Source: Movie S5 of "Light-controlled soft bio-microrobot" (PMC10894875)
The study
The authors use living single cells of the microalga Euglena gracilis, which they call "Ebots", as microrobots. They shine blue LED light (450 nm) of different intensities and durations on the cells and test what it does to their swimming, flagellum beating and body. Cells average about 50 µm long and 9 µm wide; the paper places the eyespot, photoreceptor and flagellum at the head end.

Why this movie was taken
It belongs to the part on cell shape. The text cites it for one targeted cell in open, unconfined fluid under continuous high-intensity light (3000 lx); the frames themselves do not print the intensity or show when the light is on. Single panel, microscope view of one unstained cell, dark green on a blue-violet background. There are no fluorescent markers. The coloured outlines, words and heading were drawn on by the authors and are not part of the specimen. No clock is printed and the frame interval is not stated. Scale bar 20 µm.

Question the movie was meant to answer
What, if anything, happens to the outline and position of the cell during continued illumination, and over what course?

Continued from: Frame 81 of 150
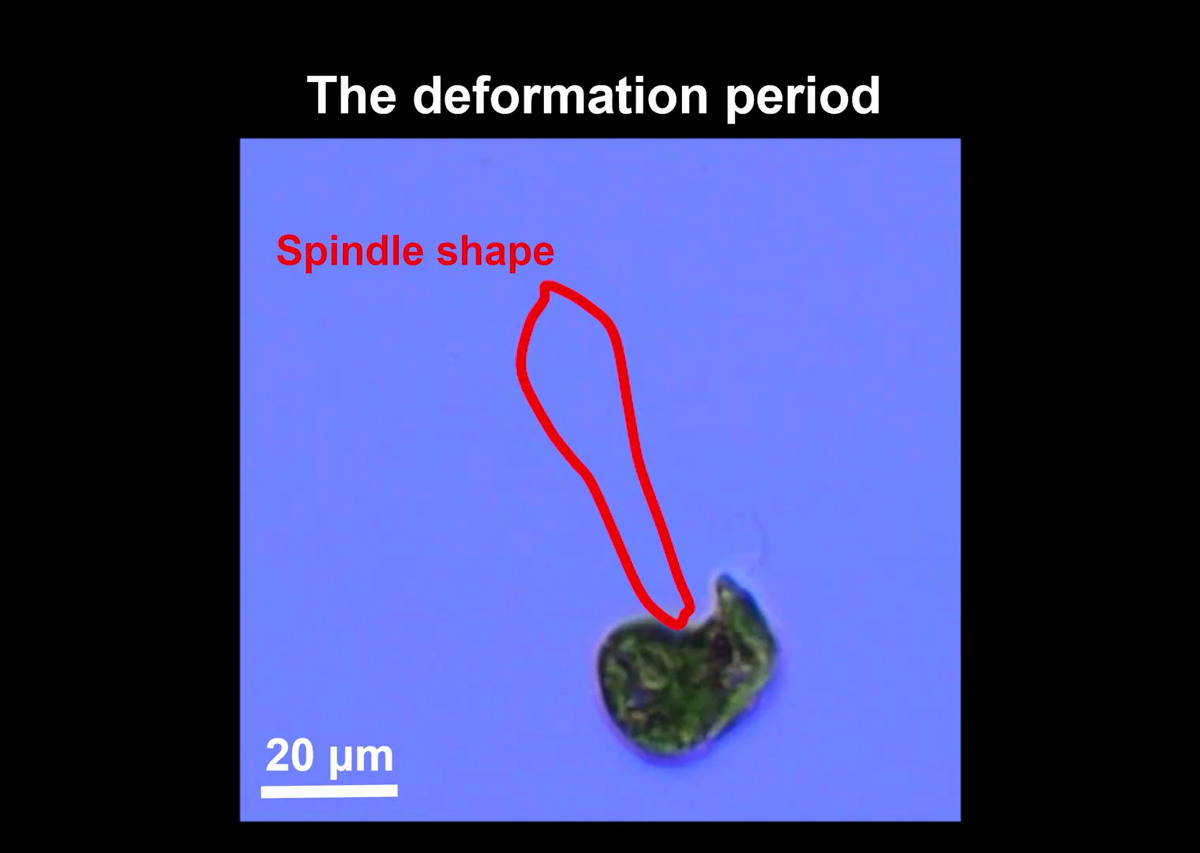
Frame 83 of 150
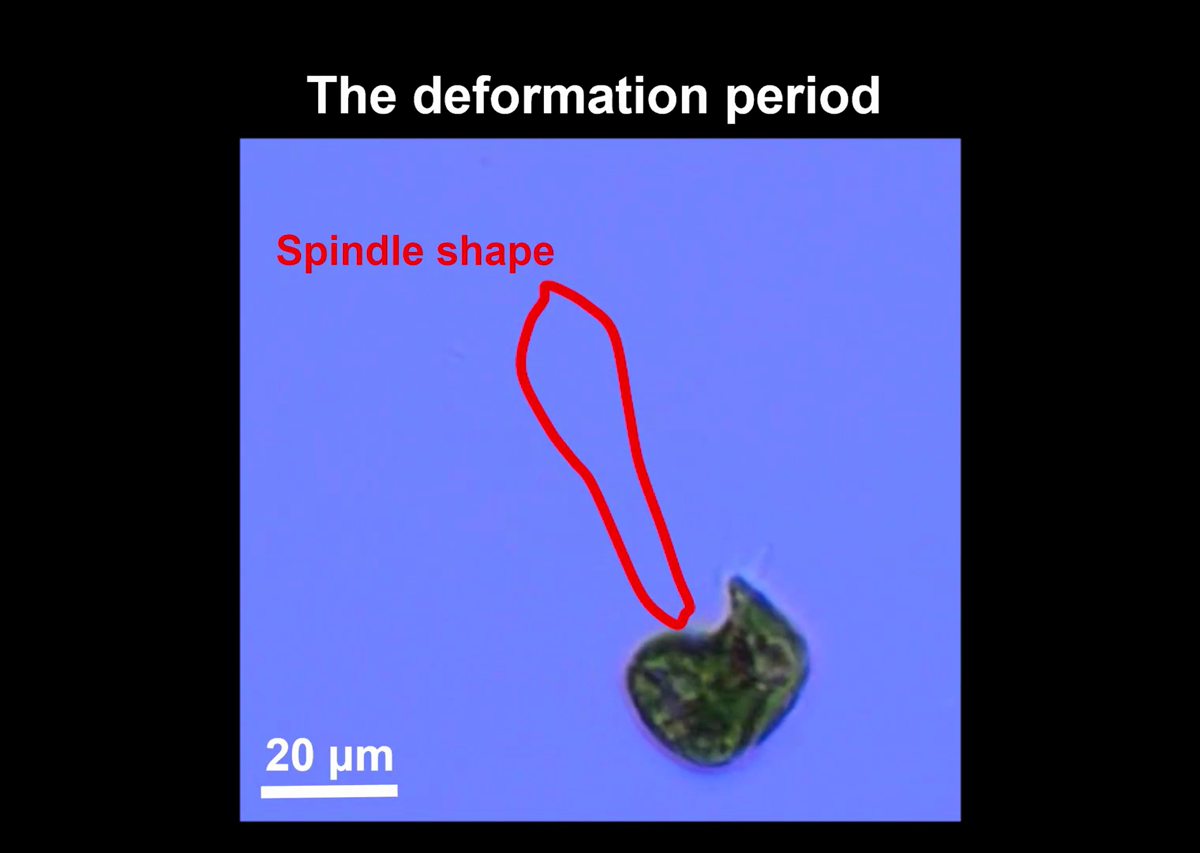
The cell now shifts sideways more than it turns, and its contraction adds little. Rear, outer flank and notch all move about 4-5 µm in the same direction over two fairly even steps, while the head tip moves about 2 µm. That leaves a turn of only roughly 5-10°, so the earlier pivoting has slowed and the head is not a fixed hinge. The flagellum changes from an open arc to a tighter loop, then a short stroke beyond the tip. It is still beating and may push the cell, but since the cell does not advance head-first, drift could explain the shift as well.

The cell's overall breadth stays near 26-27 µm, so rounding has nearly paused on this short interval. The outer flank becomes more angular, with a pale ridge ending in a small step, and the clear area beside the dark patch widens. The pellicle is probably folding where the neck meets the body, although a slight roll could expose the same features.

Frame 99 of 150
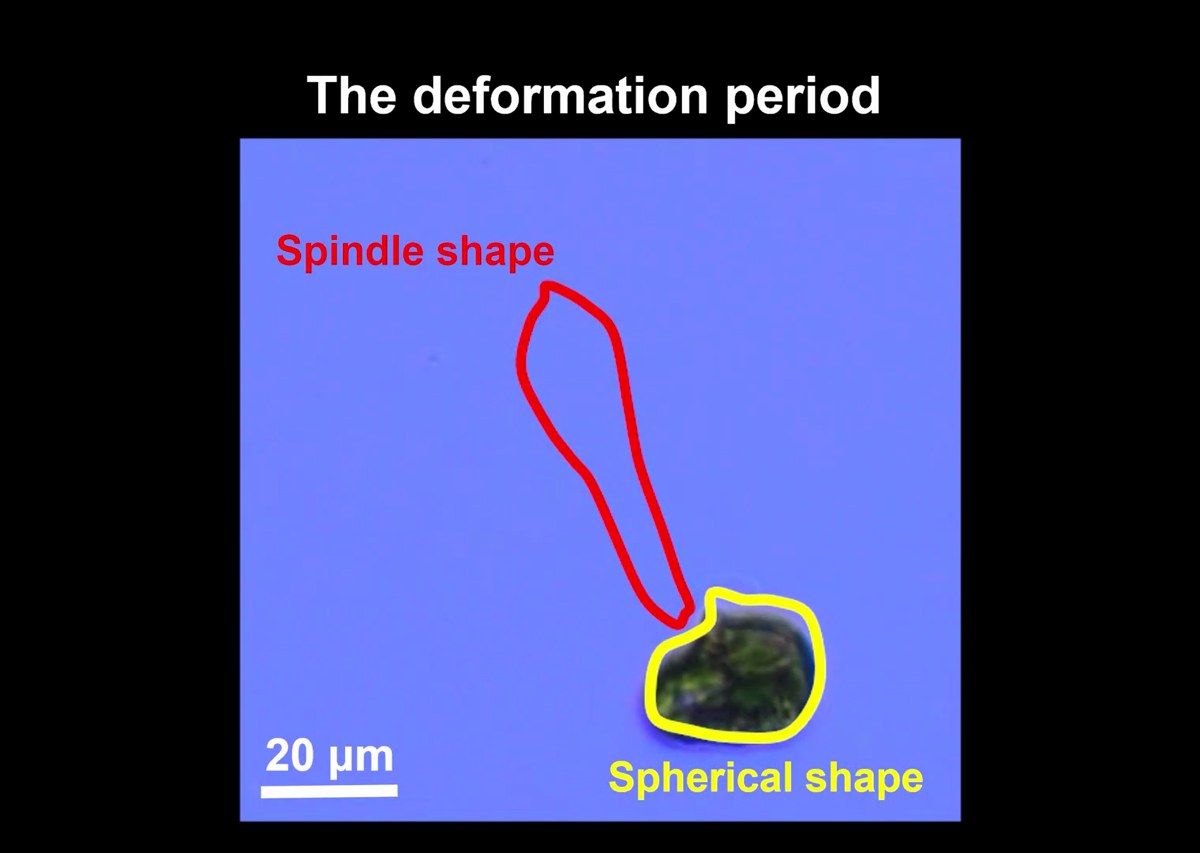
The cell's neck and beak-like head now disappear into a compact outline, leaving a rounded body that lies almost still. First the cell turns up to about 20° further in the same sense by frame 85, and its inclusions change abruptly, so it has probably rolled as well. The notch then becomes shallower, and the height from head to opposite edge falls in two steps: from about 28 to 25-26 µm by frame 88, then to about 20-21 µm by frame 99, with most of the beak lost after frame 95. The breadth stays near 25-26 µm.

Some of this may be pellicle sliding that has reached the front of the cell and drawn the neck in. But the visible area also drops by about 15%, and the cell loses focus as the beak vanishes, so the head end may instead be tilting toward or away from the viewer. The outline alone cannot separate retraction from foreshortening. A rimmed green body beside the neck, perhaps a chloroplast with paramylon, comes into view and then blurs, which fits a roll or tilt.

The authors call this shape spherical, but its flanks are flattened. If the starting spindle was round in section, a true sphere of its volume would be about 19-20 µm across, so this cell is flattened or folded. The flagellum curls close over the head and becomes faint, so its beating cannot be judged.

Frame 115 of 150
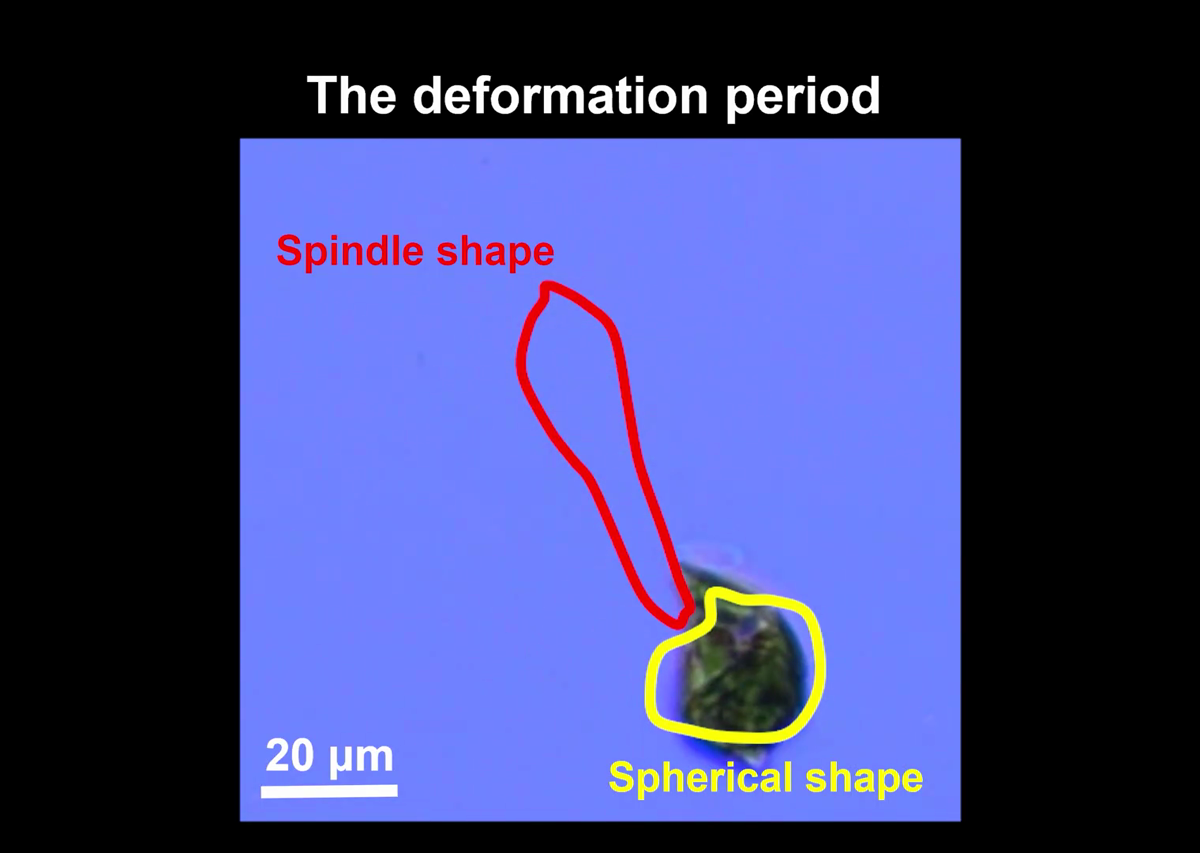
The cell does not stay in its compact form: it turns and shows a longer, narrower profile, with a beak-like head at one end and a colourless tail point at the other. Until about frame 104 it mostly holds its shape while slipping tailward. By frame 107 it has moved about 3 µm and its breadth has fallen from about 25-26 to 23 µm. The head then emerges abruptly between frames 109 and 110 as the tail point comes clear, and breadth reaches about 21 µm. From there the cell lengthens and narrows more gradually, from about 27 by 21 µm to about 31 by 20 µm at frame 115.

The sudden step brings a different set of clear inclusions and an oblique line, perhaps a pellicle fold, into view, so a roll or tilt probably explains it: the head and tail were partly foreshortened and had not been fully absorbed. The slower lengthening after frame 110, with narrowing, fits pellicle strips starting to slide back. The cell still remains far shorter and wider than its original 54 µm form. A flagellar loop is visible again over the head, so the flagellum has not been lost.

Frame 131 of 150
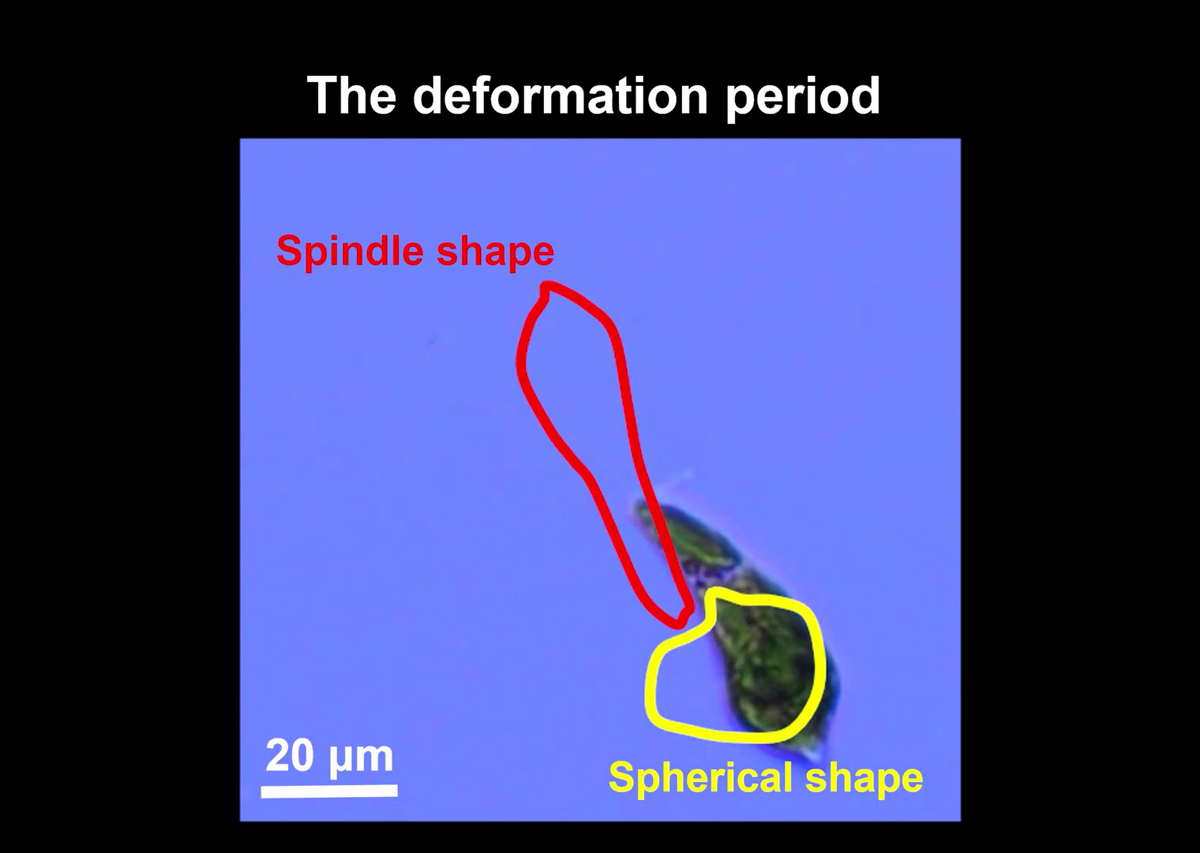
The cell is now lengthening again, so the contraction was reversible and the compact form was not its endpoint. Its head and tail move apart by about 10 µm each at a fairly even pace, close to 1 µm per frame, taking the length from about 31 to 45-46 µm. The rear meanwhile slims from about 19 to 16 µm and a neck re-forms. Lengthening with narrowing at roughly constant volume is what pellicle strips sliding back would produce. Reduced tilt may add some apparent length, but tilt alone would not readily explain the slimming. Contraction followed by re-extension is the form of one metaboly cycle.

Green contents draw out into the neck as an elongated body, with a clear, granular zone behind it, perhaps vacuoles or the reservoir. The axis turns about 15-20°, yet the midpoint shifts only 4-5 µm, so this is reshaping more than swimming. The faint flagellum still changes angle at the head. The field keeps the same bright tint throughout, one that the authors' other movies of free-swimming cells show when the light is on, so the cell probably re-extends with the light still on rather than because it was switched off.

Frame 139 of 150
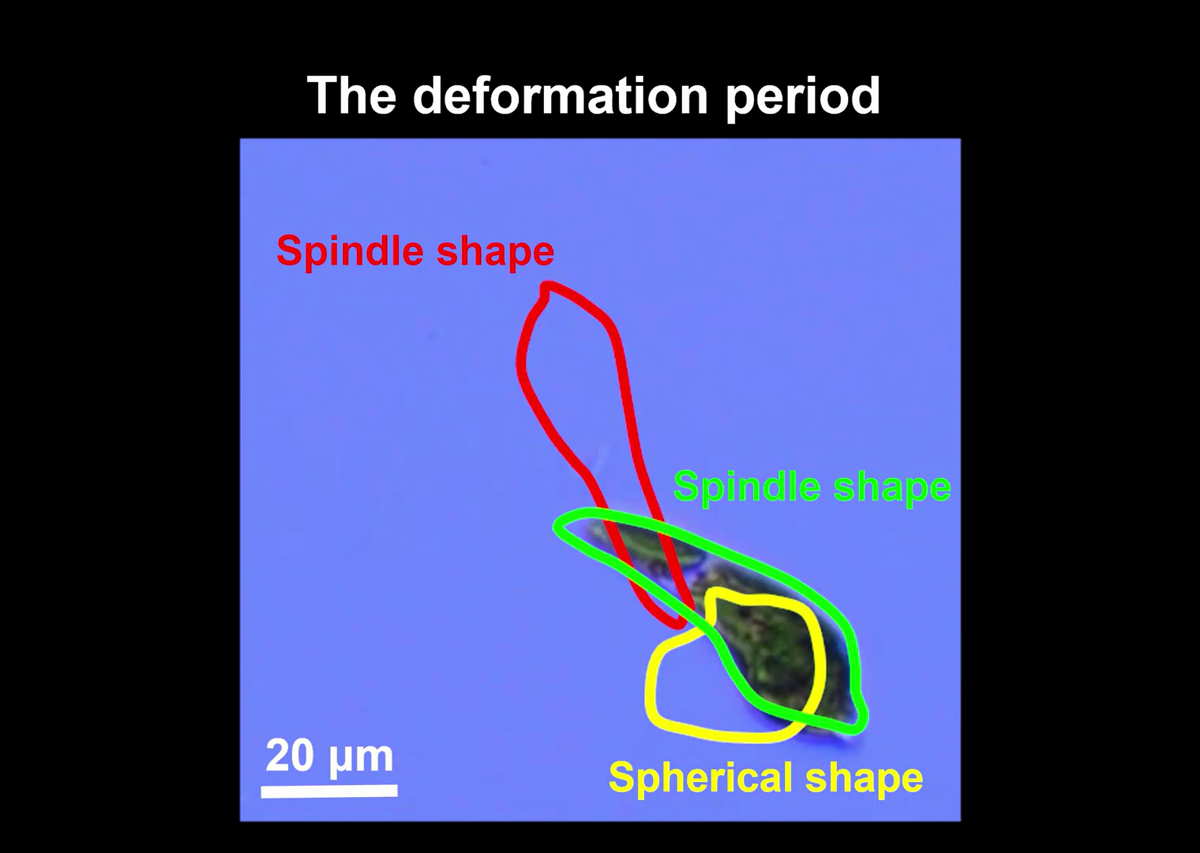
The cell has nearly regained its extended shape, completing a spindle-compact-spindle cycle, and it now mostly turns about its middle. Length rises from about 46 to 49-50 µm, with little further change in rear width. The pellicle strips are therefore probably approaching the end of their return slide. Head and tail swing in opposite directions by about 6-7 µm, turning the axis roughly 15°, mostly by frame 136, while the midpoint moves less than about 1 µm. The authors' new spindle outline extends past the visible head, so it overstates the cell's length at this moment.

The green body and granular zone keep their order as they turn, arguing against much roll. The flagellum changes from a short curved stroke to a fainter, longer thread ahead of the tip, so it could supply torque, although drift remains possible. Since the first spindle, the head has come to point about 150° away and the midpoint has shifted about 30 µm, so shape recovered but orientation and position did not.

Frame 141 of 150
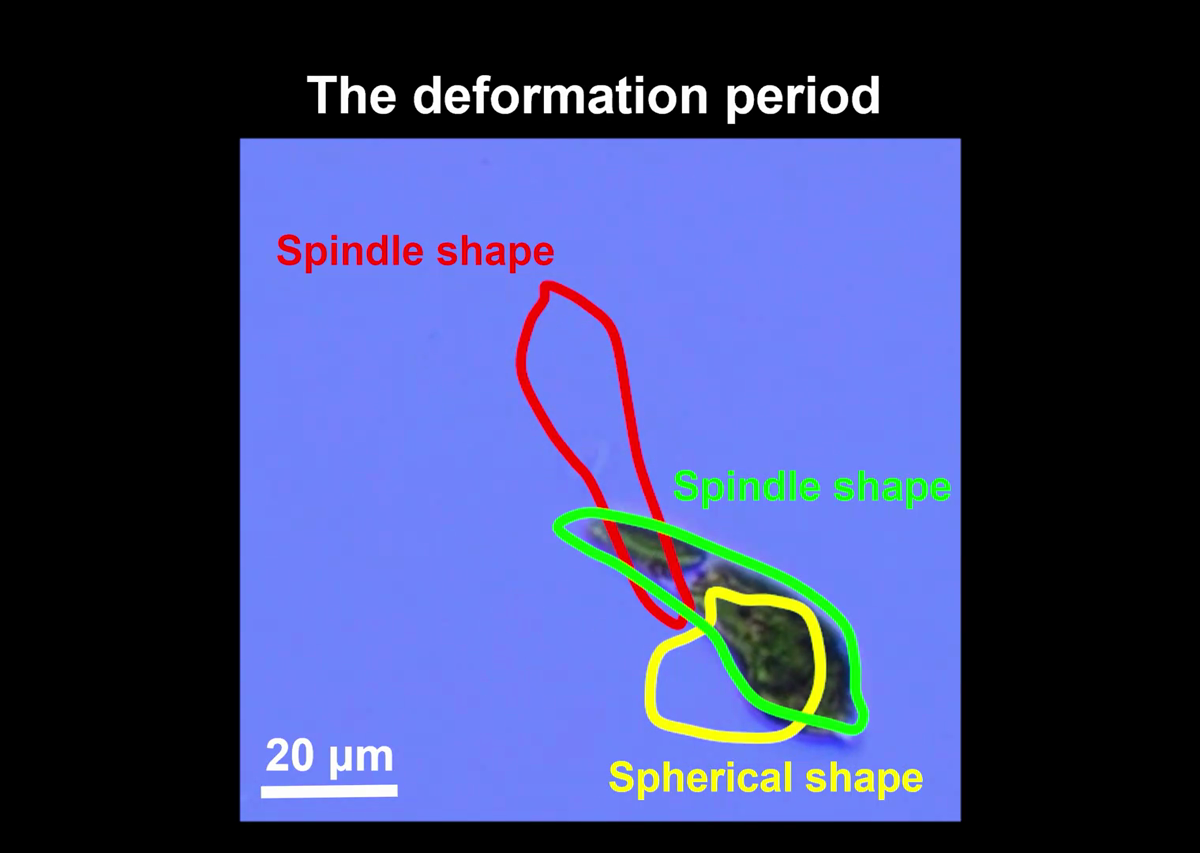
The cell shows no change over these frames: it keeps its nearly recovered spindle, about 49 µm long, with head, tail and the green body in the neck all in the same places. Even the faint flagellum ahead of the head keeps the same position and curve. The flagellum was still changing shape up to frame 138, and then it, the cell contents and the background all stop together, so this is a held video frame that displays the final outline, not a cell that has suddenly stopped.

The stillness therefore does not tell us that the pellicle strips have finished sliding back, or that the spindle is a stable endpoint under light. The slowing of re-extension seen before the hold is still real evidence that the return was nearing its end. What stands is that the cell re-extended to within about 4-5 µm of its starting length.

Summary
*Euglena* can change shape because its pellicle is flexible. From other work, protein strips slide past one another (PMC6283989), letting the cell shorten and widen at nearly constant volume (metaboly). This cell begins extended, about 54 µm long and 14 µm wide (frame 17), and stays nearly in place while its flagellum moves. From frame 43 it bends into a crescent and shortens together, mainly from the rear, through frame 67. It turns about its head as the rear rounds to about 19-20 µm across (frames 67-83). Neck and beak then drop out of the outline (frames 83-99), through some mix of retraction and tilt. The compact form, roughly 20 by 26 µm, largely holds until about frame 104. A turn or tilt then reveals head and tail (frames 107-110). The cell re-extends at a fairly even pace to about 45 µm by frame 131, then more slowly to about 49 µm by frame 138, with its rear slimmed to near its starting girth. Pellicle sliding both ways probably drives this cycle, although the strips are not resolved.

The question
The outline goes from spindle through crescent to a compact, roughly rounded form, and back to a near-spindle (frames 17, 56, 81, 99, 115, 138). The movie shows this clearly. The position also changes: the midpoint ends about 30 µm from its start and the head points about 150° away. Contraction and pivoting account for much of this, with no sustained head-first swimming; drift may contribute. The course is known only in frame order: there is no clock, the opening spindle (frames 17-41) is just five pictures each repeated, and everything after frame 138 is one held picture. The field keeps a constant tint that the authors' other free-swimming movies show with the light on, so the light was probably on for the whole cycle, re-extension included. Light as the cause is not shown, since there is no visible onset or dark control here. In the authors' microchannel movie (S6) a cell labelled without light also shortens and re-extends repeatedly, so confined cells at least do not need the added light to do this. In Movie S3, cells under strong light turn on the spot while staying mostly slender. The answer is therefore partial: clear for shape and displacement, open for rate and cause.

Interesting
1. The rear rounds while the neck stays narrow (frames 56-81). Strip sliding may be regulated locally, or the neck may be stiffer. I am fairly confident of the rear rounding, less so that the neck later contracts, because roll and tilt intrude (frames 83-110). Tracking pellicle strips or surface beads in 3D would test this.

2. The flagellum keeps changing shape while the cell turns with little headway (frames 17-83). In other work strong blue light makes *Euglena gracilis* rotate on the spot (PMC5325543), by switching the flagellum to a turning beat (PMC11588070). That fits here, but a lightly stuck cell could look the same. High-speed imaging with tracer beads, plus gentle flow to test adhesion, could separate these.

3. The cell re-extends while the light is probably still on. This could mean adaptation: under constant light the flagellar beat returns to normal after about 100 s (PMC11588070), though whether body shape follows is unknown. It could equally be a spontaneous metaboly cycle, as the unlit channel cell suggests. The reversal is clear, its cause unknown. Many unconfined cells should be filmed with logged light steps and dark controls, along with cells depleted of photoactivated adenylyl cyclase and a cAMP or calcium reporter.

